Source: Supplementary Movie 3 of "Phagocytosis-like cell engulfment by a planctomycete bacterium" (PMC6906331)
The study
The authors isolated this marine bacterium from surface seawater in Palau, and describe its cells, genome and feeding. They offered it several other microorganisms (bacteria, a tiny green alga, a yeast) and watched the mixed live cells under the microscope.

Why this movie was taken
It is one of the feeding experiments. Cells of the marine yeast Debaryomyces hansenii (JCM 1439, about 5 µm in diameter) were added to 'Ca. Uab amorphum' in a glass-bottomed dish and observed immediately by light microscopy. The paper describes 'Ca. Uab amorphum' cells as flattened, round or oval, usually about 4–5 µm across, with granular cytoplasm. No fluorescent marker is used; the image is a single greyscale transmitted-light view, and the frames do not label which cells are which. Food bacteria from the culture may also be present. Time-lapse, listed as 40× (apparently the playback speed-up); no clock is printed and the real duration and frame interval are not given. Scale bar 20 µm.

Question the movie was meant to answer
How do the bacterium and the yeast behave when mixed, and does anything happen to the yeast cells?

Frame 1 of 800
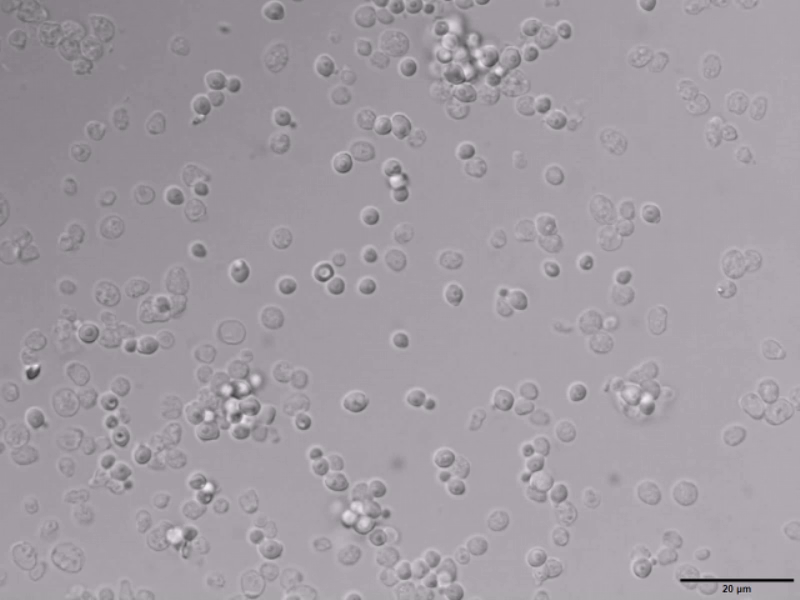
Two microbes of similar size but very different build have just been mixed. 'Ca. Uab amorphum' is a planctomycete whose flexible envelope lets the cell flatten, glide over surfaces and change shape; the study reports that it engulfs other cells in a phagocytosis-like way, which is extraordinary for a bacterium. Debaryomyces hansenii is a non-motile budding yeast held in shape by a stiff wall of glucan, mannoprotein and some chitin. The experiment asks whether the bacterium approaches the yeast, and whether prey about as large as itself can be taken in or harmed.

No cell is labelled, but the pale, flat, granular cells with round, oval or irregular outlines are probably the bacteria, and the smooth, strongly refracting spheres probably the yeast. Several of these spheres carry a smaller one, consistent with budding, although chance contact looks the same. Both types lie singly across the glass, and many already touch. In the mixed clumps, some cells sit above the focal plane and appear as bright blobs. Left of centre, a dense body overlaps a pale, irregular cell; one frame cannot separate uptake from one cell lying over another. Contact is therefore established at the start, but movement, attachment and predation remain untested.

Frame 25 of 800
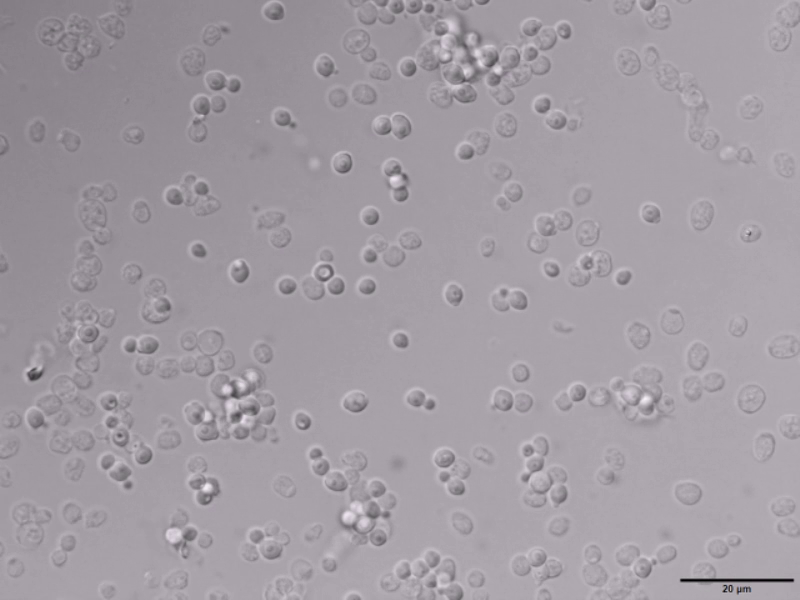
The bacteria are crawling among the yeast, probably by gliding on the glass, and so far most encounters are brief. The pale granular cells have rearranged almost everywhere, while most of the smooth refractile spheres, single or clumped, have held position; this strengthens the identification of the spheres as non-motile yeast and rules out stage drift. Flow alone is also unlikely: near the right edge, one pale cell carrying a distinct granule follows a curved path, and others move in different directions. The machinery cannot be seen; adhesive pili or moving surface adhesins are guesses.

Several bacteria leave yeast they had touched while others arrive, which fits random search as well as attraction. Left of centre, a pale cell stays around the dense body and becomes rounder as its neighbours move on. This persistent association makes chance overlap less likely, but does not show whether the body is enclosed. Free yeast show no clear swelling, shrinkage or loss of refractility, so harm remains undemonstrated.

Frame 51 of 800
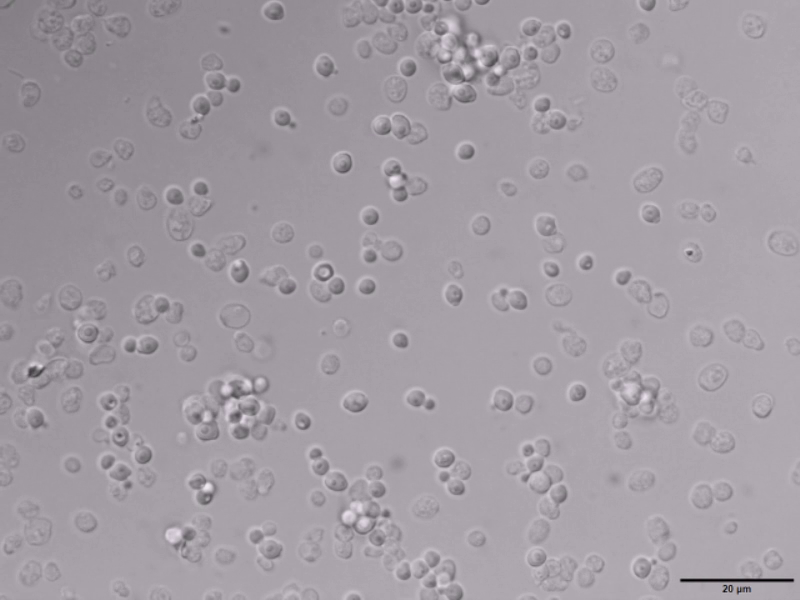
The bacteria keep turning over among the yeast, and contact seldom becomes lasting attachment. Several yeast right of centre, including one with two pale cells against it earlier, are now bare in the same places, while other bacteria have arrived beside yeast elsewhere. A few bacteria are exceptions: right of lower centre, one pale, round cell sits unmoved against a small-budded yeast, and another sits against the short yeast chain below it, so some cells adhere and stay without wrapping. The granule-bearing bacterium has travelled roughly 10 µm further along a curved path without stopping. Mostly brief encounters fit weak adhesion; any directed attraction is too weak to see here.

The best uptake candidate, left of centre, now looks weaker. The dense body stays fixed while the pale granular cell shifts sideways, leaving the body at its margin instead of well within its outline. Cargo held inside a gliding cell should normally travel with it, so overlap or partial wrapping is more likely than complete engulfment, although one focal plane cannot settle this.

Exposed yeast keep their size and refractility, so contact has caused no visible damage so far.

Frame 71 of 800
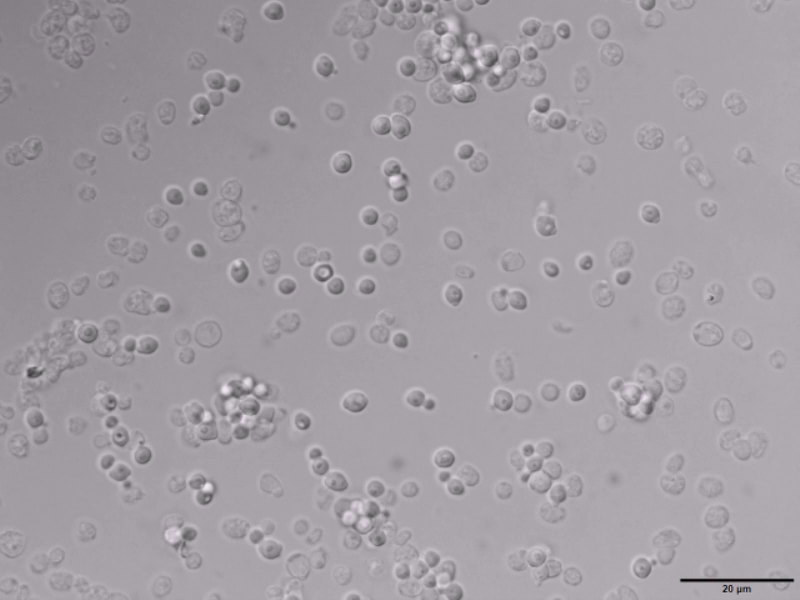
The bacteria are still searching the glass and leaving most yeast, but they have now gathered in one place. At the left side, scattered pale granular cells collect between an angular dark particle and a nearby yeast, forming a crowded patch whose outlines merge. Elsewhere they keep dispersing, so this is a local response or a trap. Attraction to material leaking from debris or a damaged cell, or simple stickiness, could each explain it. The adjoining yeast remains round and refractile, so it is not clearly the target.

The left-of-centre uptake candidate weakens further: the granular cell now lies beside the fixed dense body, touching it but not surrounding it. This was probably a yeast overlapped by a bacterium. By contrast, the granule in the roaming bacterium has travelled about 8 µm further with its cell, as carried cargo should.

Isolated yeast keep their positions, size and refractility, with no convincing engulfment or lysis.

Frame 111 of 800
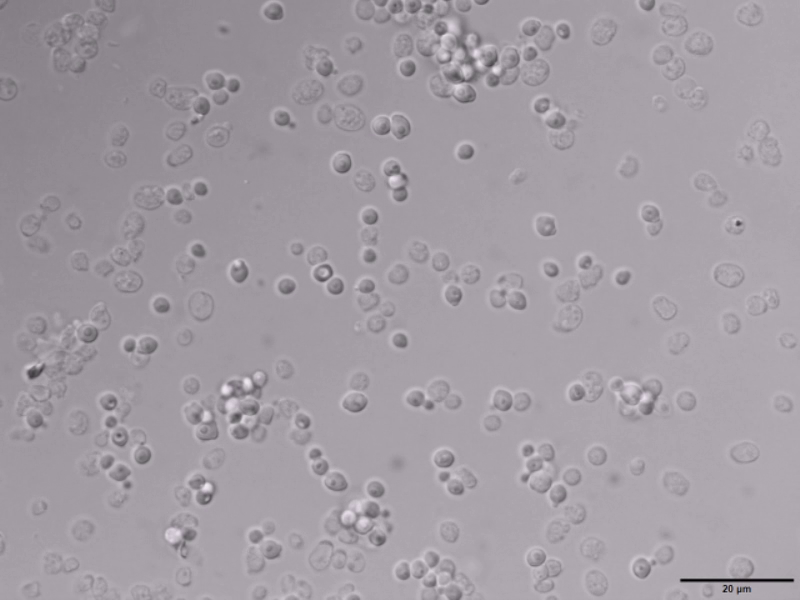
The bacteria are still cruising and moving on, and even crowding around yeast proves temporary. In the compact cluster right of lower centre, several pale rounded cells leave, exposing a fixed core of yeast; the bacterial rim was mostly visitors rather than a committed attack. Above it, one granular bacterium comes away from the neighbouring clump and settles against a lone yeast, without wrapping it. The left-of-centre uptake candidate is settled: the granular cell crawls off by about frame 81 and leaves the dense body bare, a round yeast that was never taken in. The granule carrier curves back on itself, ending about 14 µm from its start, as expected of active surface movement rather than a shared current.

The patch beside the dark particle persists but has loosened into separate cells, favouring weak adhesion or local attraction over irreversible trapping.

Near the right edge, a two-lobed bacterium stretches into a dumbbell with a narrow neck, then its lobes swing back together. This is probably division: in other work this bacterium divides as its two poles crawl apart over a surface until only a thread joins them (PMC11481906). Two tethered cells remain possible.

Exposed yeast remain refractile and unchanged, with no convincing engulfment.

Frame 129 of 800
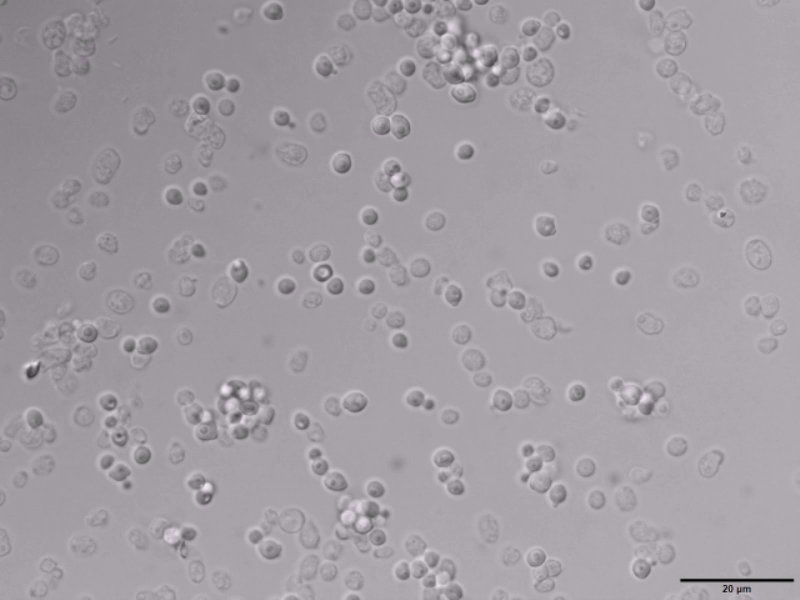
The bacteria are still exchanging partners, and they reshape as they crawl. Left of centre, the large, pale, finely textured cell goes from rounded to elongated, bends slightly and advances about 5 µm until its front meets a strongly refracting yeast. This fits a flexible envelope yielding to traction on the glass, though the adhesion machinery is unseen. Nearby, a granular bacterium crosses about 10 µm to a different yeast, while another abandons the yeast it touched. Right of centre, two more yeast lose their partners, so arrivals are offset by departures and chance search still suffices.

The patch beside the dark particle crowds again until its outlines merge, so the earlier loosening was not dispersal; continued recruitment or weak stickiness is likely. The granule carrier ends only about 3 µm away and deforms against the two-lobed bacterium near the right edge, whose lobes begin to draw apart again but do not visibly separate, so gliding is intermittent and any division is unfinished.

A pale cap remains pressed against one left-hand yeast pair throughout, but does not spread around it. No yeast is visibly engulfed or lysed.

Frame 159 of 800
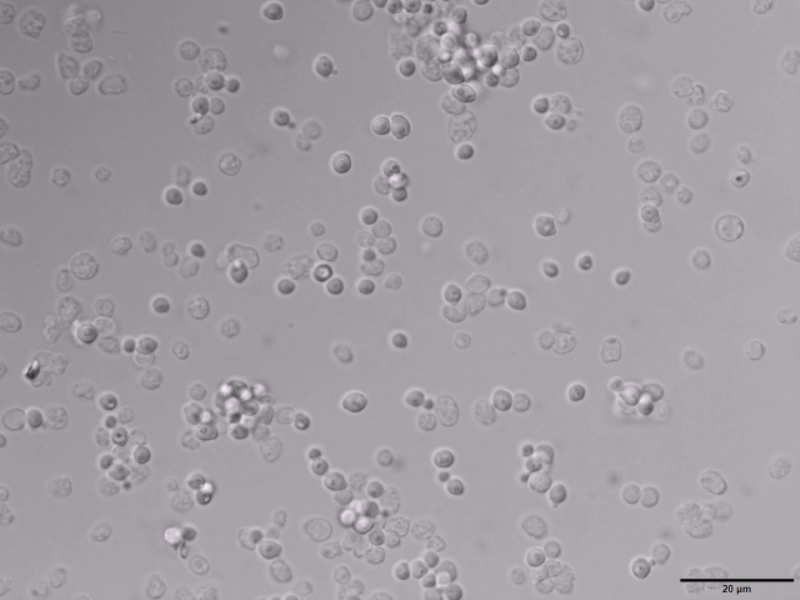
The bacteria keep trading yeast, and one of them probably completes a division. Near the right edge, the two-lobed bacterium stretches once more until its lobes hang on a fine neck; the link then gives way at about frame 143, one lobe lifts briefly off the glass, and two separate cells settle side by side. Parting by pulling on a surface matches the division described for this species in other work (PMC11481906), although the release of two tethered cells would look similar.

Contact can also last without becoming uptake. The large pale cell that had just reached the refractile yeast left of centre swings from its lower side, past its right flank, to its upper side, touching it almost throughout while the yeast stays put. It then stretches into a bent shape along the yeast's upper edge. Sustained adhesion while crawling around the wall is likely; the yeast is not enclosed.

Elsewhere, a large granular bacterium leaves the yeast pair below the upper clump and travels roughly 14 µm toward a previously bare yeast, and the granule carrier resumes moving, ending about 7 µm away. The patch beside the dark particle thins again, so gathering there is reversible.

The pale cap on the left-hand yeast pair persists without spreading. Exposed yeast remain refractile, with no clear engulfment or lysis.

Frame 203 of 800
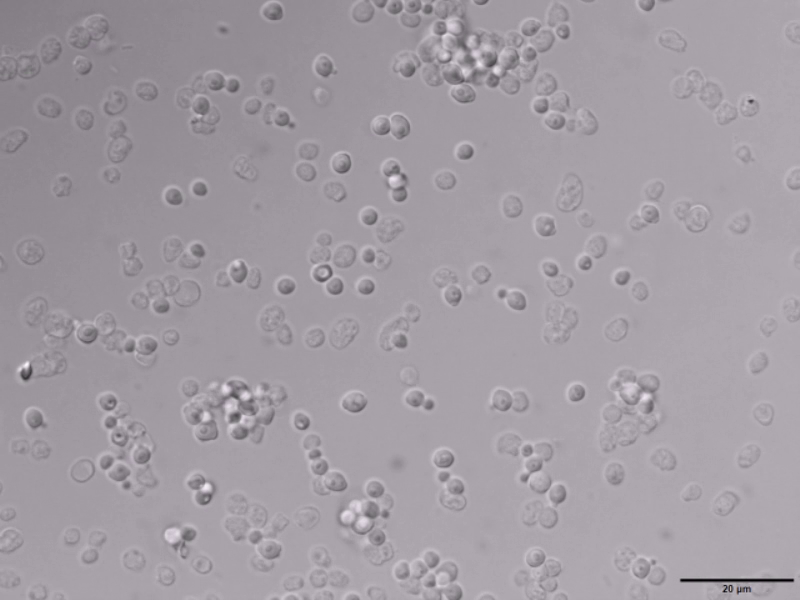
The bacteria still treat yeast as surfaces to crawl around, and even close-fitting contact does not commit them to uptake. Left of centre, the bent cell on the refractile yeast turns back down its right flank, slides beneath it and leaves on the far side as a free, rounded cell by about frame 190. It has stayed against the wall for more than half a turn, so its adhesion both slides and releases. Near the centre, a large granular bacterium moves from the bud of one yeast to its mother cell, then leaves both intact. Its neighbour slides under another yeast and detaches.

A new candidate appears between these yeast: a bacterium arrives at a lone sphere and curves along one side. This could be the start of a phagocytic cup, but a soft cell deforming against a stiff wall looks the same, and the yeast is not enclosed.

Several bacteria gather late beneath the right-hand clump, while the granule carrier travels about 14 µm elsewhere. Local attraction or chance convergence could explain the gathering.

The pale cap on the left-hand pair still has not spread. Isolated yeast remain refractile, with no clear engulfment or lysis.

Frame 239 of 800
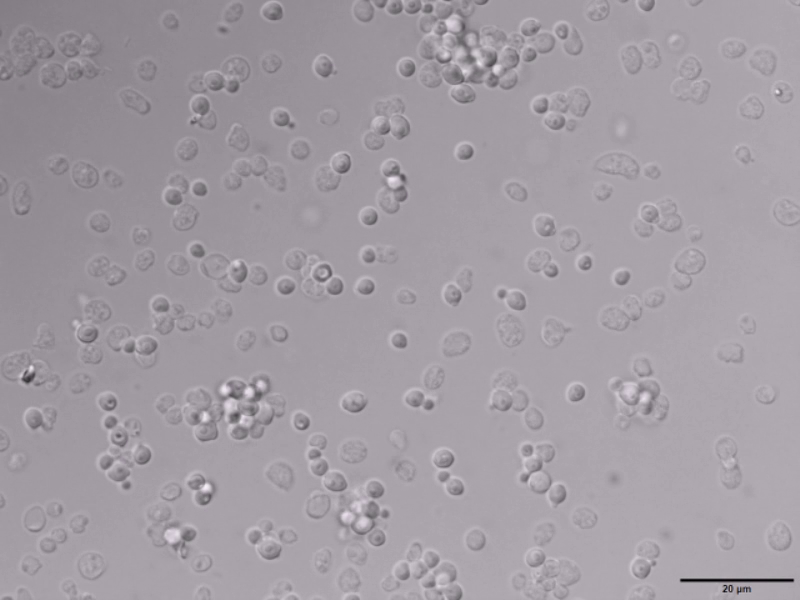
The bacteria release yeast even after moulding closely to them, so the best recent uptake candidate has failed. The lone yeast near the centre that had a bacterium curved along one side is now bare, unmoved and still refractile; that curve was therefore more likely a soft cell deforming against a stiff wall than a committed phagocytic cup.

The same touch-and-go continues elsewhere. At a pair of left-hand yeast, a large granular bacterium arrives, passes the lower flank and begins to leave as another settles above. The large, smooth-textured pale cell crosses about 8 µm and returns to the strongly refracting yeast it had crawled around before. The crowd beneath the right-hand clump has mostly dispersed, which argues against strong, lasting attraction.

Right of the upper centre, an oval bacterium advances about 9 µm while stretching into a pointed crescent, again showing a deformable envelope. A two-lobed form near the right edge arises when a smaller cell comes against a larger one, so it is probably contact, not division.

The pale cap still has not spread, and no engulfment or lysis is evident.

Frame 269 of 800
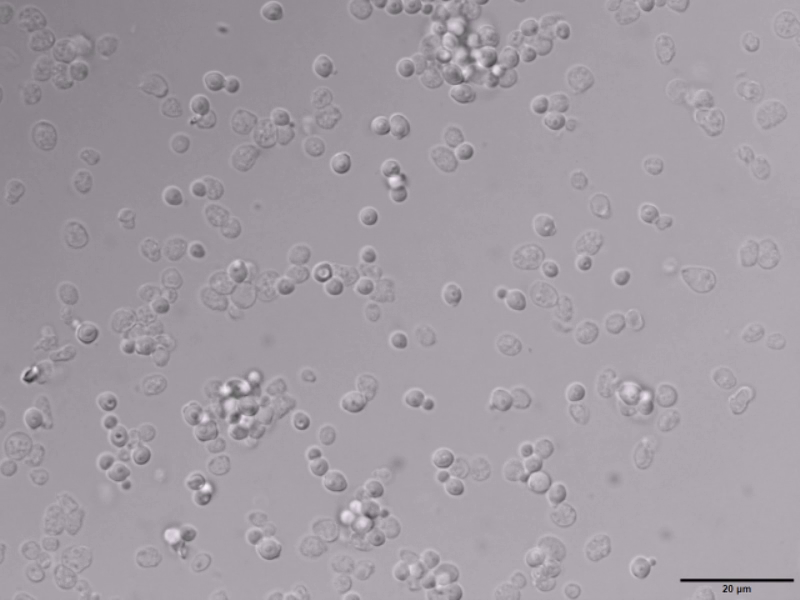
The bacteria are using yeast as surfaces to crawl on, and the large, smooth-textured cell again shows sustained contact without uptake. Back on the strongly refracting yeast left of centre, it travels more than halfway round, from the left flank over the top, down the right side and underneath. It stays against the wall almost throughout, while the yeast keeps its position and outline. A second such circuit favours adhesion that holds yet slides, rather than gliding past an obstacle; the adhesive molecules are unseen.

The pale cap beneath the yeast pair to its lower left finally lets go of its place. After more than 150 frames pressed there it slides to the larger cell's lower right flank at about frame 253 and rounds up, so the cap was a living bacterium and this very long contact was not uptake. Granular bacteria then converge on the pair until their outlines overlap, while the patch beside the dark particle empties. Local attraction, stickiness or chance convergence could explain the new crowd, which hides part of the pair.

Turnover continues: two bacteria settle against a formerly bare yeast in the upper centre, while a nearby pair loses its visitors. Exposed yeast remain intact and refractile, with no clear engulfment or lysis.

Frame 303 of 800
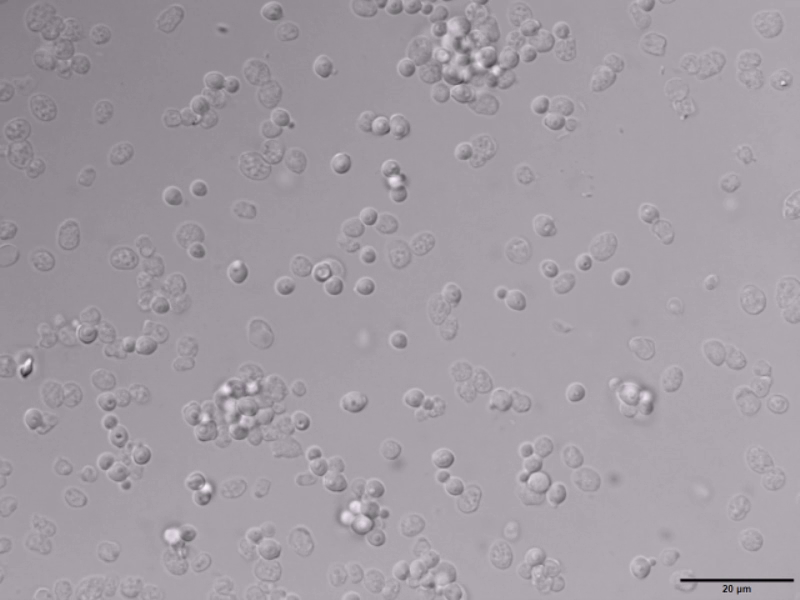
The bacteria keep letting go of yeast, and the latest crowd has turned out to be temporary too. The large, smooth-textured cell that had crawled around the strongly refracting yeast slips off its lower side and moves about 8 µm away as a free oval, so its sliding adhesion was again reversible. The granular bacteria that hid the yeast pair to the lower left also disperse, revealing the larger cell and smaller partner still round and in place. Nothing now covers the larger cell's underside, so the long-lasting pale cap left neither wrapping nor visible damage. Meanwhile other granular cells gather around a yeast just above, then mostly leave it, with several now beside the next yeast below. These shifting, short-lived groups fit weak stickiness or chance convergence better than lasting attraction to one damaged cell.

A pale cell now overlaps the ring-like yeast left of centre, extending past its right side. It could be partial wrapping, but one cell lying over or under the other looks the same. Several formerly crowded yeast nearby are bare, unmoved and refractile, with no clear engulfment or lysis.

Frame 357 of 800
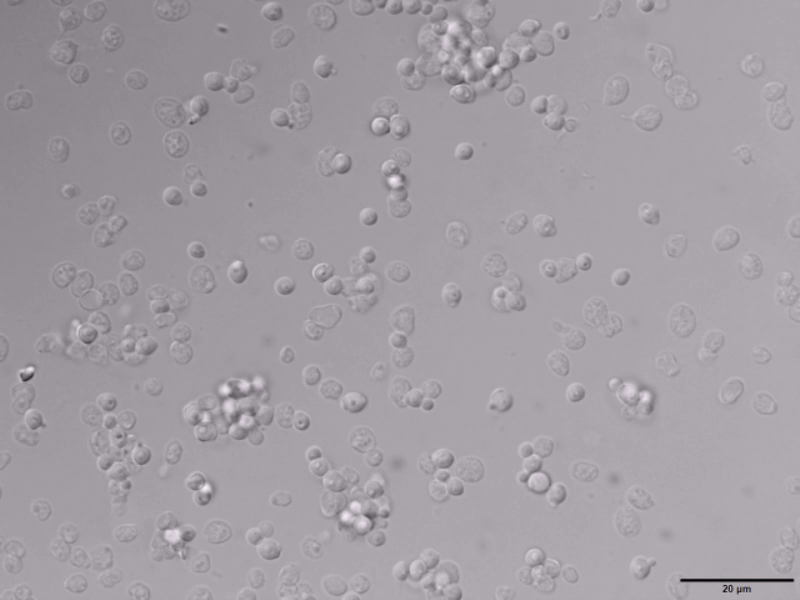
The bacteria keep cycling on and off the yeast, and the overlapping cell at the ring-like yeast left of centre did not become an engulfer. That yeast is exposed again in the same place; its ring-like look gives way to an ordinary outline as the cell shifts, so it probably tilted or settled slightly and was never enclosed. Several granular cells now press between its two neighbours to the right instead. Right of lower centre, the pale, round bacterium that has sat against a small-budded yeast for about 300 frames also leaves, exposing both mother and bud intact.

The large clump lower left of centre loses much of its pale rim. As the visitors leave, its brightest, out-of-focus cells shift to the upper edge, so bacteria crawling through it have probably nudged loosely held yeast; settling within the pile is another possibility. Meanwhile others crowd the yeast chain to its left, then begin to thin.

The large, smooth-textured cell roams about 12 µm, rounding up and then bending. In the upper right, a bacterium advances about 7 µm with a thin, pointed tail trailing behind it, probably envelope drawn out from an adhesion point. Exposed yeast remain refractile, without clear engulfment or lysis.

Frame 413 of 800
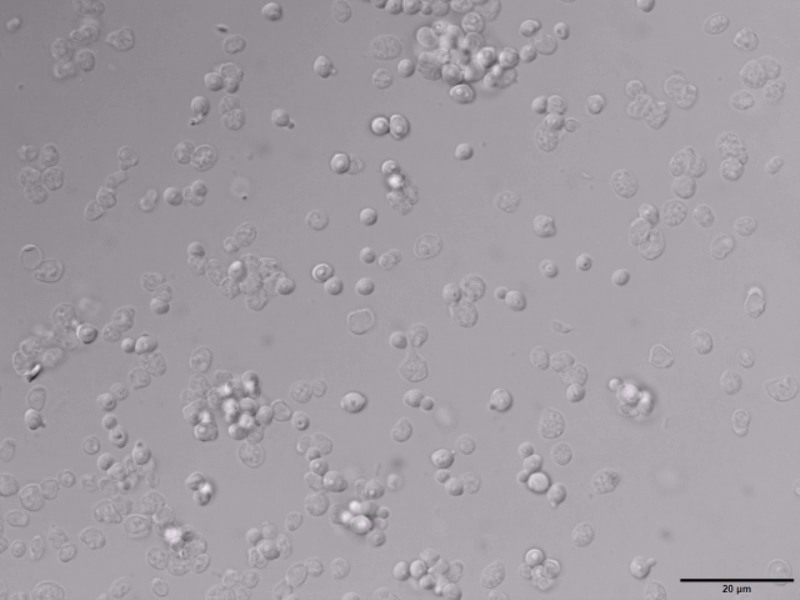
The bacteria keep moving from one yeast to another, and they also bunch with each other, so clustering need not be a response to prey. In the upper right, several granular bacteria now touch in small groups, some with no yeast among them. Weak adhesion between bacteria could explain this, as could chance meetings.

Left of centre, the granular cells pressed among the ring-like yeast's neighbours disperse, exposing intact spheres. Later, others collect between two formerly bare yeast just to the left, until their outlines merge. Both yeast remain visible and in place, so this is crowding, not demonstrated uptake. Right of lower centre, the pale cell seated against the short yeast chain since the start leaves at the end, another very long contact without uptake.

Bacteria gather again around the dark particle, which turns and shifts by roughly 2 µm while nearby yeast hold still. They are probably pushing or pulling it.

Just below centre, a granular bacterium crawls off a lone yeast and is drawn into a flask shape, its narrow neck left behind at the yeast and at a rounded cell beside it. The two cells were separate before the neck formed, so this is an adhesive tether, not division. No engulfment or lysis is evident.

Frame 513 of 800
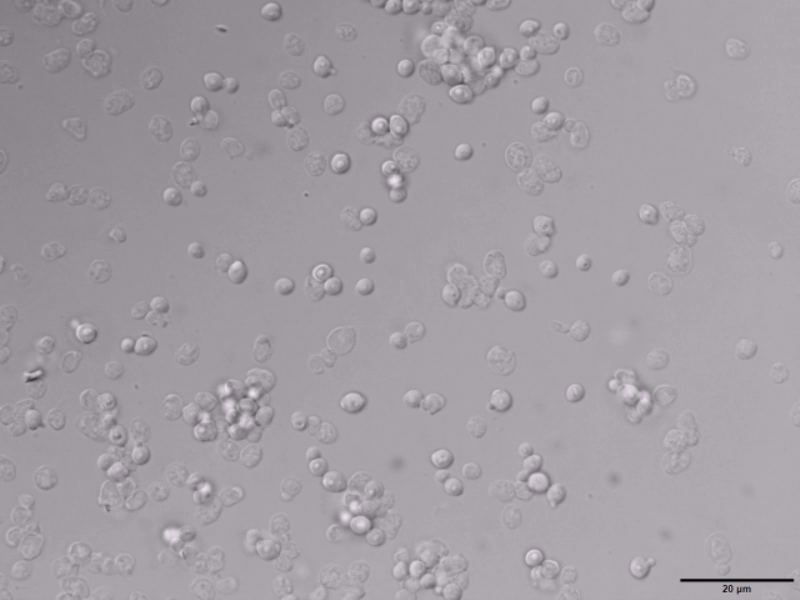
The bacteria's gatherings with each other are as short-lived as those around yeast, which supports weak adhesion over commitment to prey. In the upper right, the bunches of granular cells break up and most move away. Left of centre, the crowd that merged between two yeast clears early, and both spheres reappear round and unmoved, so uptake there is excluded.

New visits replace the old. Right of centre, granular bacteria first string out between two yeast, then pack against the left one and stay for the rest of the interval. Others slip beneath the upper-centre pair and around the lower clumps. Chance meeting plus slight stickiness still suffices, though weak local attraction remains possible.

The flask-shaped bacterium's neck snaps almost at once: the granular cell rounds up and crawls on to another yeast, while the rounded cell glides about 9 µm away in a different direction, leaving the lone yeast bare and in place. A stretched tether that recoils like this shows real adhesion under traction, but too little to hold a moving cell. The dark particle swings through several orientations with little net travel, probably turned by bacteria pushing past. Exposed yeast remain refractile, with no clear engulfment or lysis.

